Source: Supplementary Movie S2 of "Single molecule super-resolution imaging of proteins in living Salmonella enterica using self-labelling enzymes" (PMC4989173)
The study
The authors fuse bacterial proteins to the self-labelling enzymes HaloTag or SNAP-tag, label them with cell-permeable dyes, and localise and track single molecules in living Salmonella.

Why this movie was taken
It is one of four tracking movies, each of a different tagged protein. Here it is SpaS-HaloTag; SpaS is part of the inner membrane export apparatus of the SPI1 type III secretion system. Grey signal is the TMR dye on the tag (561 nm excitation, TIRF microscope, live bacteria on agarose). Coloured lines are computed trajectories, one colour per track. Single panel; the cell outline is not drawn. The paper gives 31 ms exposure, 67 ms cycle (about 15 frames per second) and 500 frames; the printed clock runs from 00:00 to 00:15, apparently in min:s, which does not match that rate, so real timing is uncertain. The bar is unlabelled; it is 1 µm in the matching figure.

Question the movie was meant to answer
Where do labelled SpaS molecules appear, and how, if at all, do they move over time?

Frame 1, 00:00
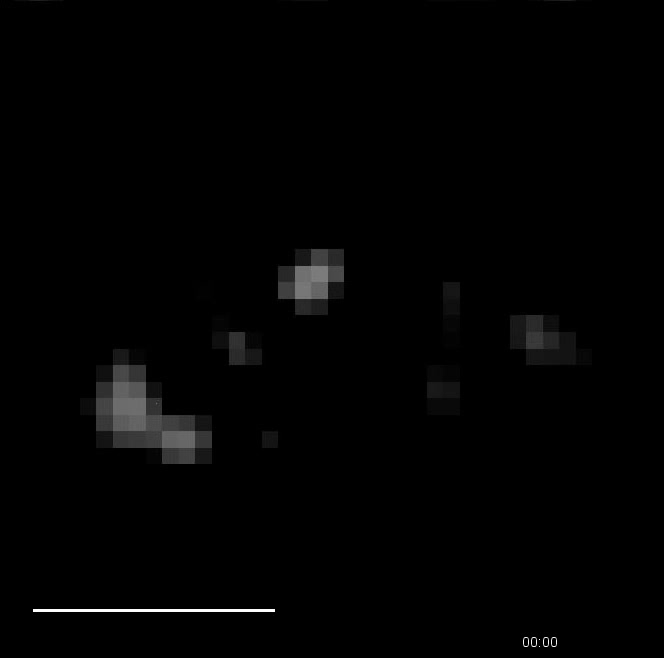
SpaS is an inner membrane protein of the SPI1 type III secretion system, the injectisome *Salmonella* uses to push effector proteins into host cells. In other work, SpaS sits with SpaP, SpaQ, SpaR and InvA in the export apparatus at the base of the needle complex, with its C-terminal domain in the cytosol. There it cleaves itself and helps switch export from needle-building substrates to later ones, the translocators and effectors. Each apparatus is thought to hold about one SpaS, so a SpaS locked into a finished machine should barely move, whereas an unassembled copy should diffuse in the membrane. Tracking the TMR dye on its HaloTag tests which behaviour occurs.

At the start, labelled SpaS appears as separate foci rather than an even membrane glow. One compact bright focus stands apart, two others partly merge, and several fainter ones lie between and beyond them. If the bar is 1 µm, the foci span roughly 2 µm, which would fit a single bacterium, though no outline confirms this. The compact foci are near the optical blur limit, so their size does not measure a complex. The faint ones may be molecules deeper in the TIRF field, fast movers or background. No trajectories are drawn yet, so mobility is still unknown.

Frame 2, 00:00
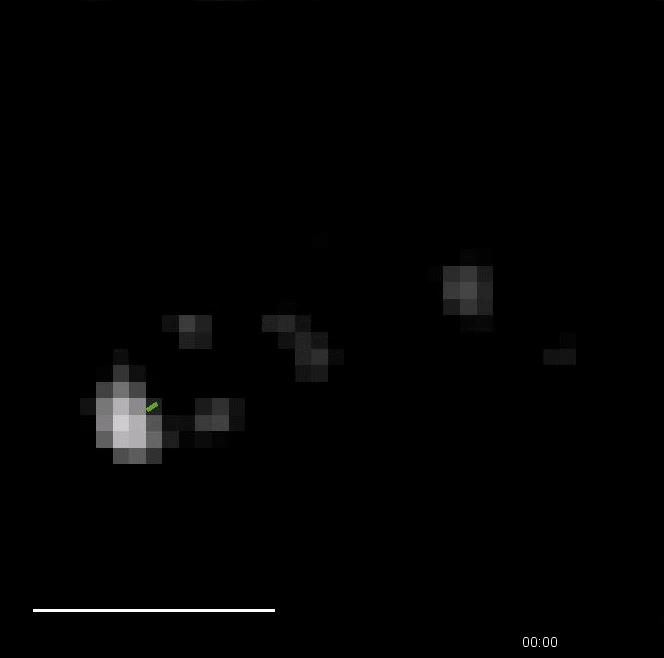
SpaS now appears to show two behaviours: one site keeps emitting while the rest of the labelled population rearranges between two successive views. About 25 views share each clock second, so this took well under a tenth of a second. The left-hand focus persists and almost doubles in brightness, more than one held molecule would explain, so a second SpaS or a newly lit dye probably overlaps it. The first track step there is only about 50 nm if the bar is 1 µm, close to plausible localisation error, so it does not establish real movement. The line lies slightly beside the brightest signal, so its match to this focus is uncertain. The tiny speck there earlier was probably this track's start, so a track had already begun.

The adjoining focus has left its position. Its SpaS may have diffused into the brighter spot, adding its light, or about 200 nm away to the weaker focus nearby; dye blinking or bleaching could also explain the loss. The isolated bright focus has gone too, while a focus about 60% as bright appears some 600 nm farther out and fainter ones lie between. That turnover fits mobile, unassembled SpaS, but without tracks linking these spots, identities remain unknown.

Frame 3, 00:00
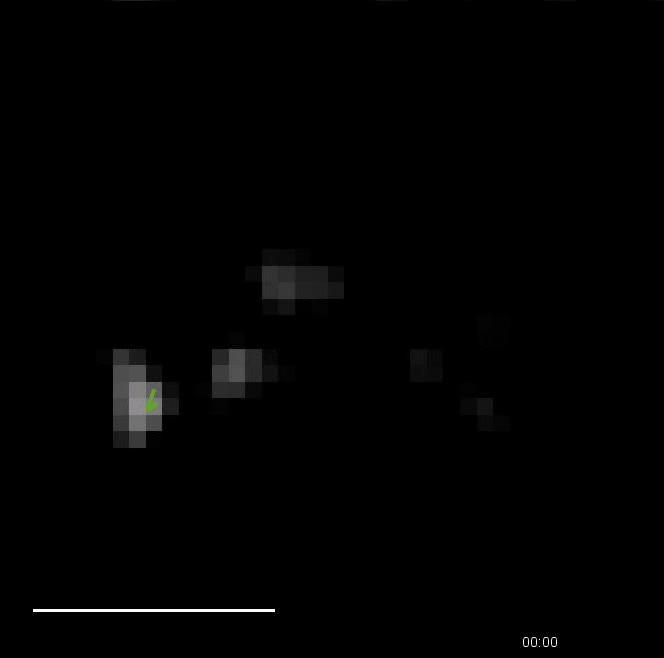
The tracked SpaS still looks confined. Its path has gained steps but doubles back within roughly 100 nm, if the bar is 1 µm, instead of carrying it away along the membrane. That would fit SpaS held in an export apparatus, though a path this short could also come from slow diffusion plus localisation error.

The track now overlaps the left-hand focus, which strengthens their match. This focus has dimmed by more than a third and its peak has shifted about 100 nm toward the track. A second labelled SpaS probably overlapped it briefly, then moved off, blinked or bleached, leaving more of the tracked molecule's light. The focus remains elongated, so another emitter or motion during the exposure may still contribute.

Elsewhere, the isolated far focus has gone and faint spots appear at new places. The neighbouring focus now lies about 200 nm away and is brighter; it could be one SpaS diffusing or a different molecule, since no track links the positions.

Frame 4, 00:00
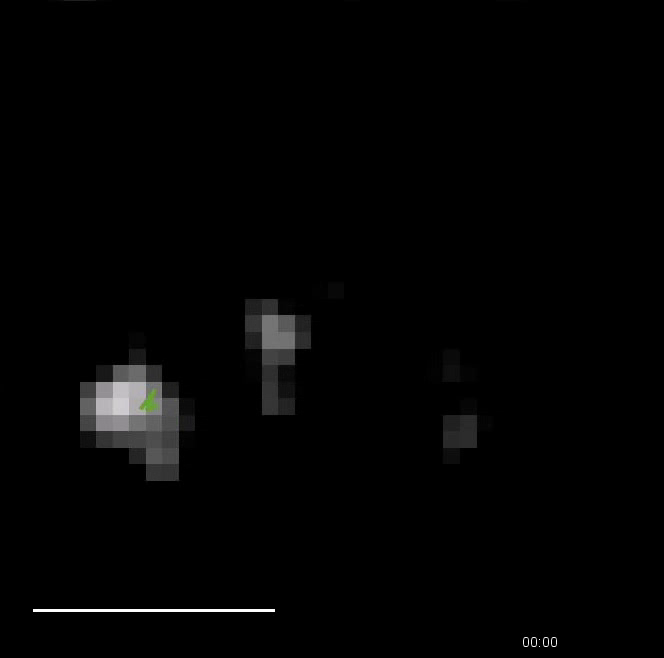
The tracked SpaS remains confined while the labelled population around it keeps rearranging. Its path has gained steps but still folds back within about 100 nm, if the bar is 1 µm. Continued return to one patch makes tethering, perhaps in an export apparatus, somewhat more likely, although slow diffusion with localisation error still fits.

The surrounding focus has brightened and spread, and its peak now lies about 115 nm from the track's centre, with a dimmer tail on the opposite side. One stationary SpaS would not readily produce this shape, so at least one other labelled copy is probably there, having diffused in or come out of a dark dye state. The peak's shift off the track weakens my earlier match between the focus's brightest light and the tracked molecule.

The two neighbouring foci have given way to one brighter focus between them, roughly 200 nm from each. Either SpaS could have diffused there, or both could have gone dark while another appeared; no track distinguishes these.

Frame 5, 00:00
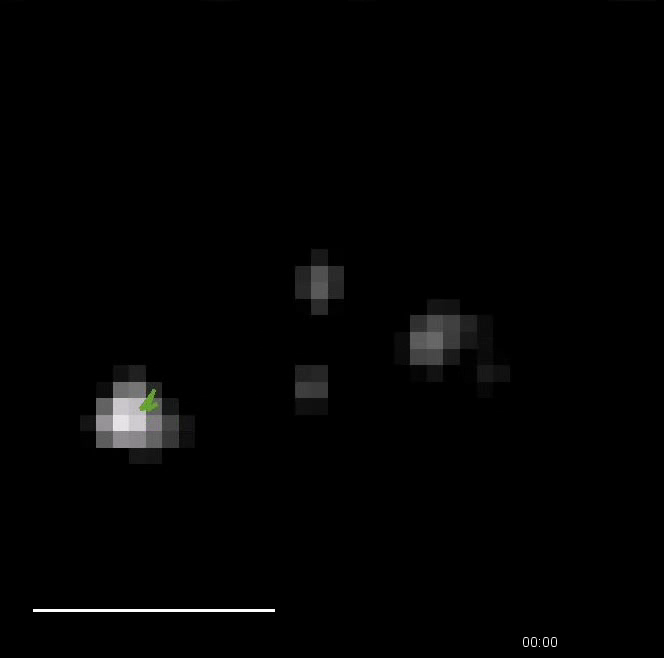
Labelled SpaS still holds at the left-hand site, while the rest of the population turns over again. The bright focus there persists and has become more compact: its dim tail is gone, as expected if the suspected second copy diffused away, blinked or bleached. The light that remains fits one long-lived emitter better, though closely overlapping copies are not excluded.

The track stays within about 100 nm and gains no visible step, so it adds no new evidence for tethering. It still lies about 130 nm from the focus's peak; a small overlay offset could contribute, so my earlier use of that gap against their match was too strong.

The middle focus has vanished, and two fainter ones now lie roughly 250–280 nm away on opposite sides. One SpaS could have diffused to either place, but not both. Farther out, a brighter focus appears about 400 nm from the last one seen there. This suits mobile, unassembled SpaS, but with no tracks there, dye switching remains possible.

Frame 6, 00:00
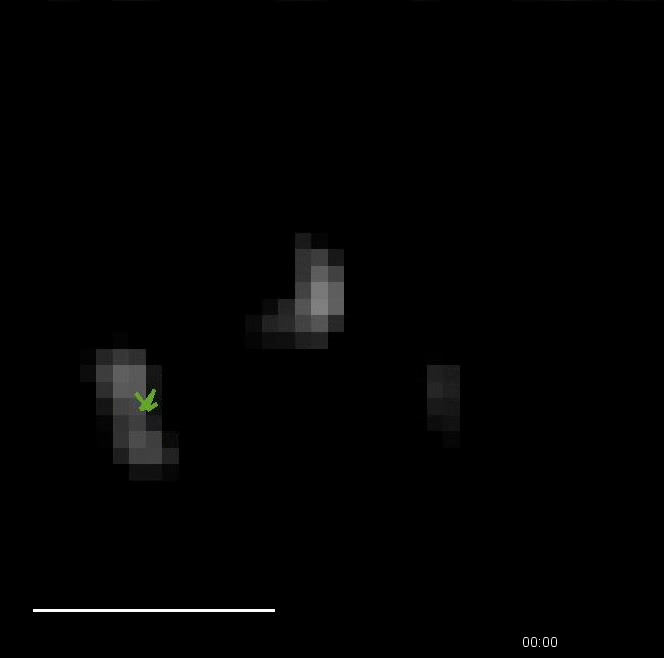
Labelled SpaS at the left-hand site no longer looks like one fixed emitter: its compact focus has dimmed and stretched into two lobes about 270 nm apart, if the bar is 1 µm. Two copies separating in the membrane would explain this best, so my reading that the compact light fitted one long-lived emitter better now looks doubtful. One SpaS moving fast during the exposure, or a dye switching on nearby, could also produce the shape.

The track has gained a step toward the brighter lobe, ending roughly 90 nm from its peak, yet still spans only about 100 nm. One tracked SpaS therefore remains confined, possibly in an export apparatus, while the second lobe would be an untracked neighbour.

In the middle, the upper focus persists and brightens with a new sideways tail, while the lower one disappears. The tail suggests a moving or second SpaS. The far focus gives way to a faint one about 220 nm off, through diffusion or dye switching.

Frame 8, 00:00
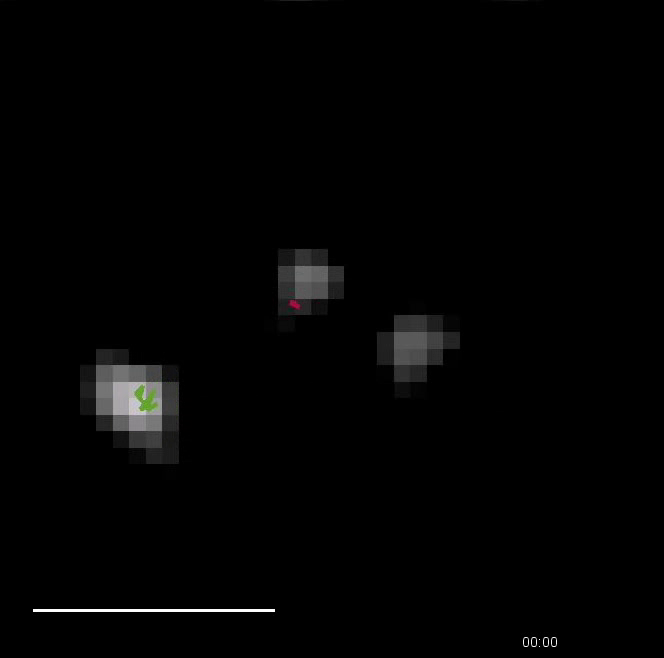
A second SpaS in the middle of the field now has a track, and it too moves little. Its path is a short stub, with steps of a few tens of nanometres if the bar is 1 µm. The nearby focus shifts by under 100 nm and then stays put while dimming. This may be another SpaS held in an export apparatus, but so few steps could equally be a slow stretch of diffusion, and the track lies about 110 nm from the focus's peak.

At the left-hand site, the two lobes have merged into one bright, compact focus while the track still folds within about 100 nm. My reading of two copies separating did not hold; a neighbouring SpaS probably drifted back over the tracked one, or dyes switched on there. The peak now nearly coincides with the track, which argues against a fixed overlay offset.

The far focus brightens and relocates in successive jumps of about 150–200 nm, suggesting mobile, unassembled SpaS, though dye switching remains possible.

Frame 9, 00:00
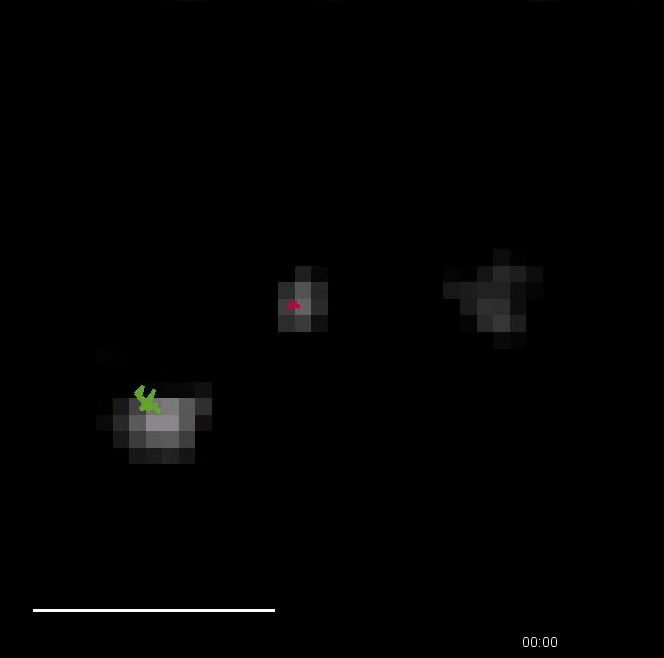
The second tracked SpaS, in the middle of the field, still looks held. Its track has added a step or two yet stays within about 50 nm, if the bar is 1 µm. The dimming focus, though, has shifted roughly 120 nm, more than the track did, and its peak now lies about 40 nm from the track. This strengthens their match, but the focus's own shift weakens the case for a fixed molecule. Retention in an export apparatus is possible, but the path is still short.

At the left-hand site, SpaS light has dimmed and its peak has moved about 150 nm, while the track has taken a small step the same way, widening its span to roughly 140 nm. Loss of an overlapping neighbour, by diffusion or bleaching, would explain the dimming; the tracked copy may also be drifting, so my "about 100 nm" confinement was slightly too tight.

The far focus is replaced by a faint, spread signal nearly 400 nm away. That suits fast, unassembled SpaS blurred during exposure, or different dyes switching on.

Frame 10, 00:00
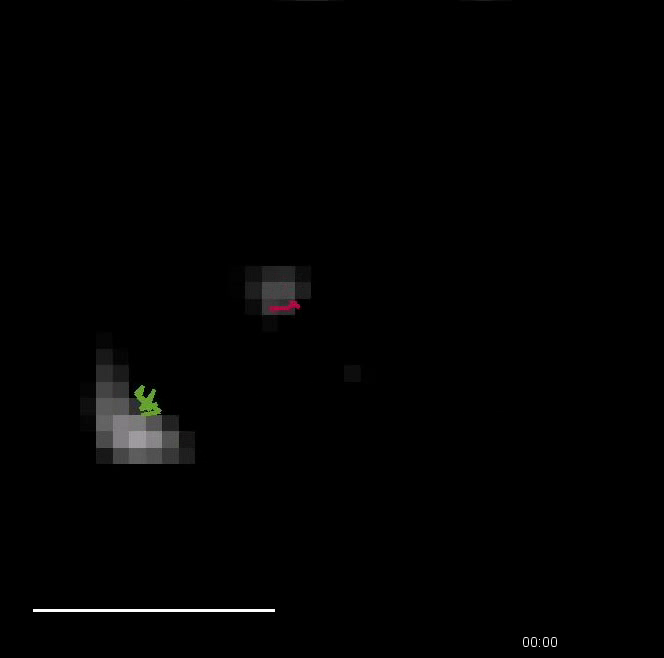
The second tracked SpaS, in the middle, is less firmly held than it looked. It has taken a sideways step of about 90 nm, if the bar is 1 µm, and the focus has shifted about 100 nm the same way. This shared movement strengthens their match, but the path now spans about 120 nm, so my "within about 50 nm" reading was premature; slow or intermittent diffusion now competes with retention in an export apparatus.

At the left-hand site, the first tracked SpaS steps back about 80 nm yet stays within its earlier span of roughly 140 nm, so it still looks confined. The surrounding light has brightened, its peak has moved about 130 nm, and a tail now reaches some 400 nm from it. That is too long for one stationary molecule and probably means another SpaS, either moving along the membrane during the exposure or newly visible as its dye switched on.

The far signal has gone, through diffusion, blinking or bleaching.

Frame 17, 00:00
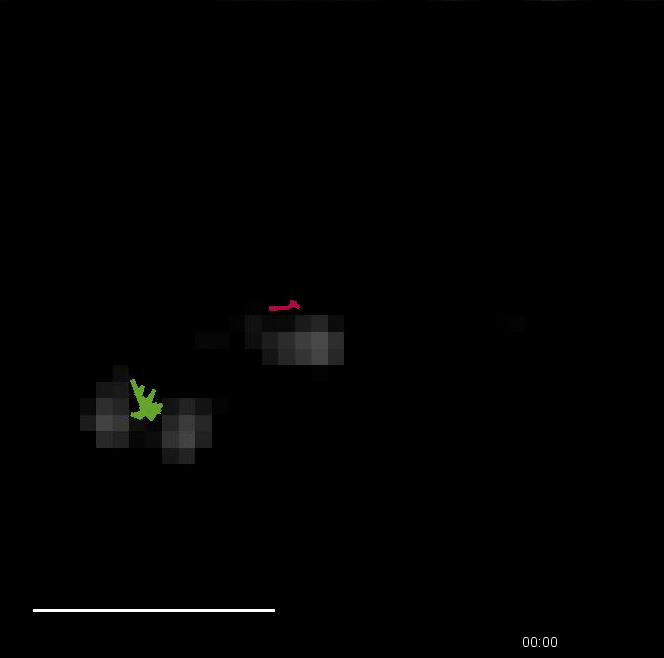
The left-hand site most likely holds several labelled SpaS that meet and part rather than one fixed molecule. Its light gathers into a bright, compact focus, stretches into two lobes, gathers again, then separates into two dim foci about 340 nm apart if the bar is 1 µm. Such repeated exchange fits short-range diffusion within a patch of membrane, though independent dye blinking could mimic it.

The first track now reaches about 170 nm across, and most of it lies in the dark gap between those foci. I gave it too much weight as one tethered SpaS: overlapping copies could pull a fitted position between them.

In the middle, SpaS light spreads into a streak some 600 nm long, fades out, then returns about 210 nm from the unchanged second track. That track therefore offers no further evidence for retention. The far focus reappears, shifts roughly 330 nm and vanishes, consistent with mobile SpaS or dye switching.

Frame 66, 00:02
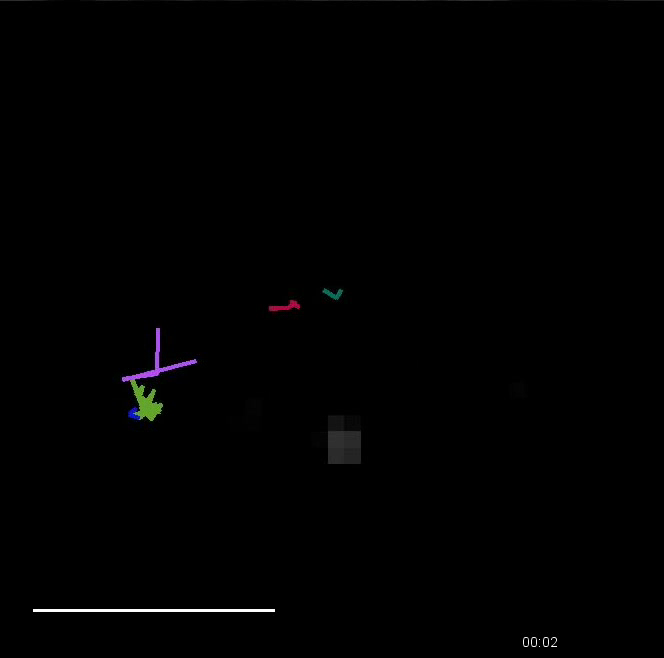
Labelled SpaS keeps changing place throughout the bacterium-sized area while its total light falls to about 15% of the opening level within clock 00:01 and about 8% by the end, most likely through TMR bleaching. The left-hand site does not simply die away. It dims, gathers and splits repeatedly, goes dark for a few views late in 00:01, flares brightly for one view and then returns only faintly. The middle is lit as often, in about half of the views, with foci usually shifting by 100 nm or more from view to view. At the end one faint focus remains, about 800 nm from the left-hand site.

A SpaS is now tracked moving well beyond the earlier paths. Late in 00:01 light appears just above the left-hand site, flares about 280 nm away at that site's edge, then leaves a weak focus about 320 nm back. The new track spans about 310 nm in segments of roughly 150–300 nm, if the bar is 1 µm. This fits unassembled SpaS diffusing in the inner membrane, though the focus changes brightness greatly between steps, so two molecules may have been linked.

Two other new tracks are short. One, about 50 nm long beside the first track, starts between two foci about 300 nm apart, so it may not follow one molecule. The other, about 70 nm near the second, covers a focus that holds within about 25 nm for two views before light appears 190 nm away: a brief pause rather than proven anchoring. The two old tracks stay unchanged even when light returns beneath them, so they record past positions.

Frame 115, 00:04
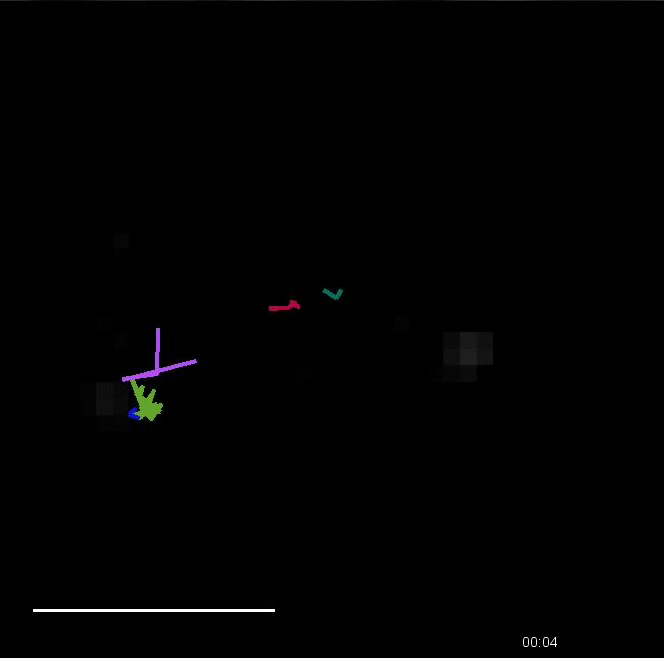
Few labelled SpaS remain visible, and they turn over between sites instead of staying at one. Usually only one or two clear foci show at a time, yet together they range over about 1.8 µm, if the bar is 1 µm. The left-hand site is far from spent: it is lit in about a third of the views, more often than any other equal area, and at times brightly, with foci beside, on and just above the old tracks.

Near the end of 00:03 the brightest focus alternates between the left-hand site and the middle in successive views, some 500–600 nm apart. One SpaS making each of those jumps would need to diffuse at roughly 1–2 µm²/s, probably too fast for a tagged protein with several membrane spans. Separate copies becoming visible in turn, as dyes switch or slow enough to form a focus, explain it better. Shorter shifts of 100–300 nm elsewhere could be real diffusion of unassembled SpaS.

No track grows or begins, probably because these molecules are too dim, brief or mobile to link, so neither retention nor free movement gains tracked support. The interval ends with a focus on the far side and a weak one beside the left-hand site.

The left-hand site's darkness was therefore temporary, and blinking or movement must add to bleaching in explaining local losses.

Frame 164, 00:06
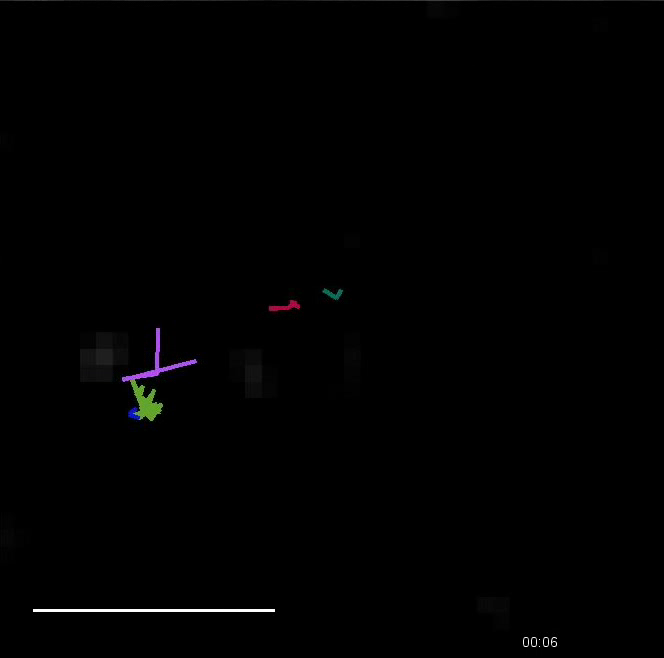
SpaS signal stays lively to the middle of this interval and then nearly stops, probably because the last bright TMR dyes bleach. Until early in 00:05, single bright foci keep appearing in turn in the middle, at the left-hand site and occasionally on the far side. The left-hand site is lit most often, in nearly half of these views. Around 00:05 it carries light in several successive views within about 150 nm, if the bar is 1 µm, while another focus appears and vanishes near the second track. That fits a small pool of SpaS that stays in or re-enters this patch, while other copies pass through the rest of the membrane; dyes blinking in turn would look similar.

From mid-00:05 most views contain no focus that stands out, and total light drops from about 7% to 2% of its opening level. SpaS light then reappears at the outer edge of the left-hand site in three of the last four views, within about 120 nm, with a dimmer spot about 600 nm away.

No track changes, so this is recurrence, not tracked confinement. Because the other sites fall silent first, the left-hand site now looks like a favoured patch, through retention, a longer-lived dye or better illumination there.

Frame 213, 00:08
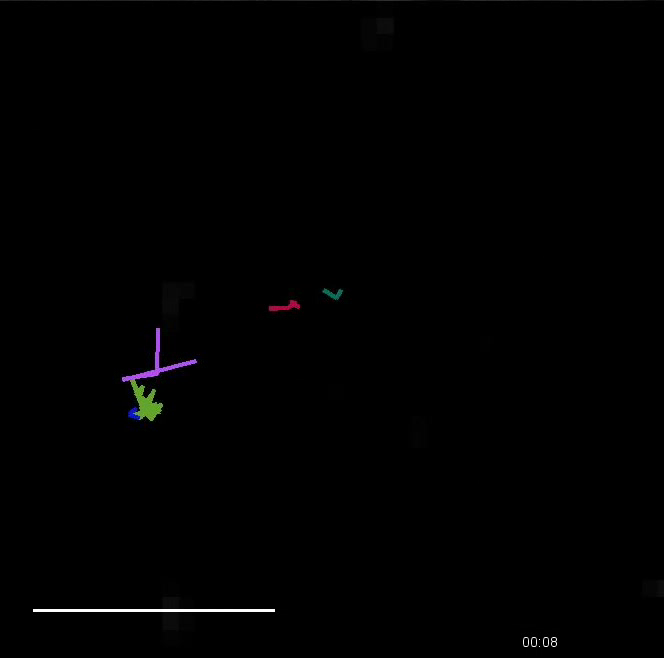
The few SpaS copies that still emit now light up almost only at the left-hand site. About a quarter of the views show a dim focus there, while no other area of equal size elsewhere in the field shows more than one. The site holds roughly half of the remaining light in a tenth of the bacterium-sized area. Background or stray dye scattered at random would not collect like this.

Successive sightings lie about 50–200 nm apart, if the bar is 1 µm, and all fall within a patch roughly 130 nm wide and 300 nm long at the outer edge of the old tracks. SpaS moving within a small membrane region would explain this best. Several copies held close together, whose dyes blink in turn, would also fit, and dim foci add localisation error of tens of nanometres. A lasting fluorescent impurity cannot be ruled out.

Late in 00:07 one brighter focus appears about 300 nm away, on the other side of the old tracks, followed in the next view by a dim one back at the patch's upper edge. The site is then dark for the last several views, as are the middle and far side. No track changes, so confinement is inferred from recurrence, not from following a molecule.

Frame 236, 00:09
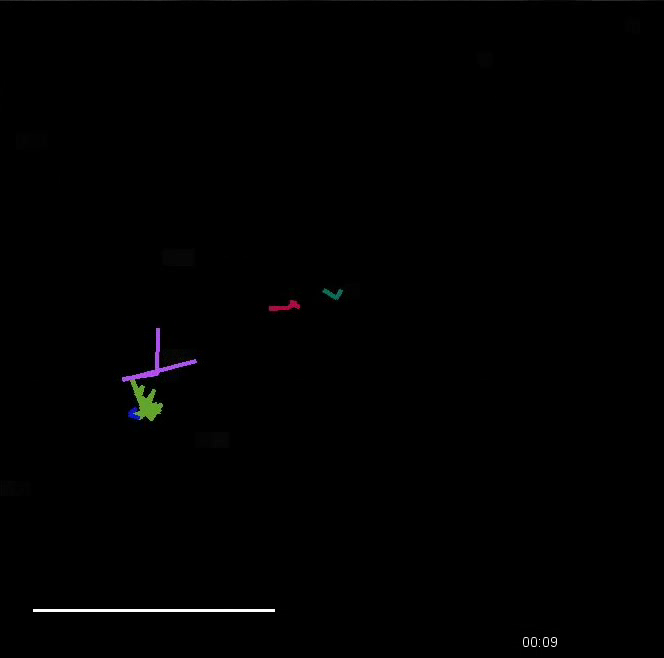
A labelled SpaS lights up again beside the left-hand site after a short dark spell, so that patch still holds at least one usable dye. A dim focus appears just above and outside the old tracks and returns within about 80 nm. Light then brightens about 210 nm below it, if the bar is 1 µm, comes back weakly about 180 nm up, and glimmers there a few more times, fading. One SpaS moving back and forth within a small membrane region would explain the sequence. Separate copies whose TMR blinked on in turn would also fit, since no track joins the positions.

No other equal area shows more than one such focus in this interval, so the return supports a favoured patch, perhaps where SpaS is retained or where the membrane lies well within the TIRF field. Shifts this large argue against a single rigidly anchored SpaS. By the end only faint, scattered spots remain, indistinguishable from background. That still fits a nearly bleached population, and the unchanged tracks add nothing about mobility.

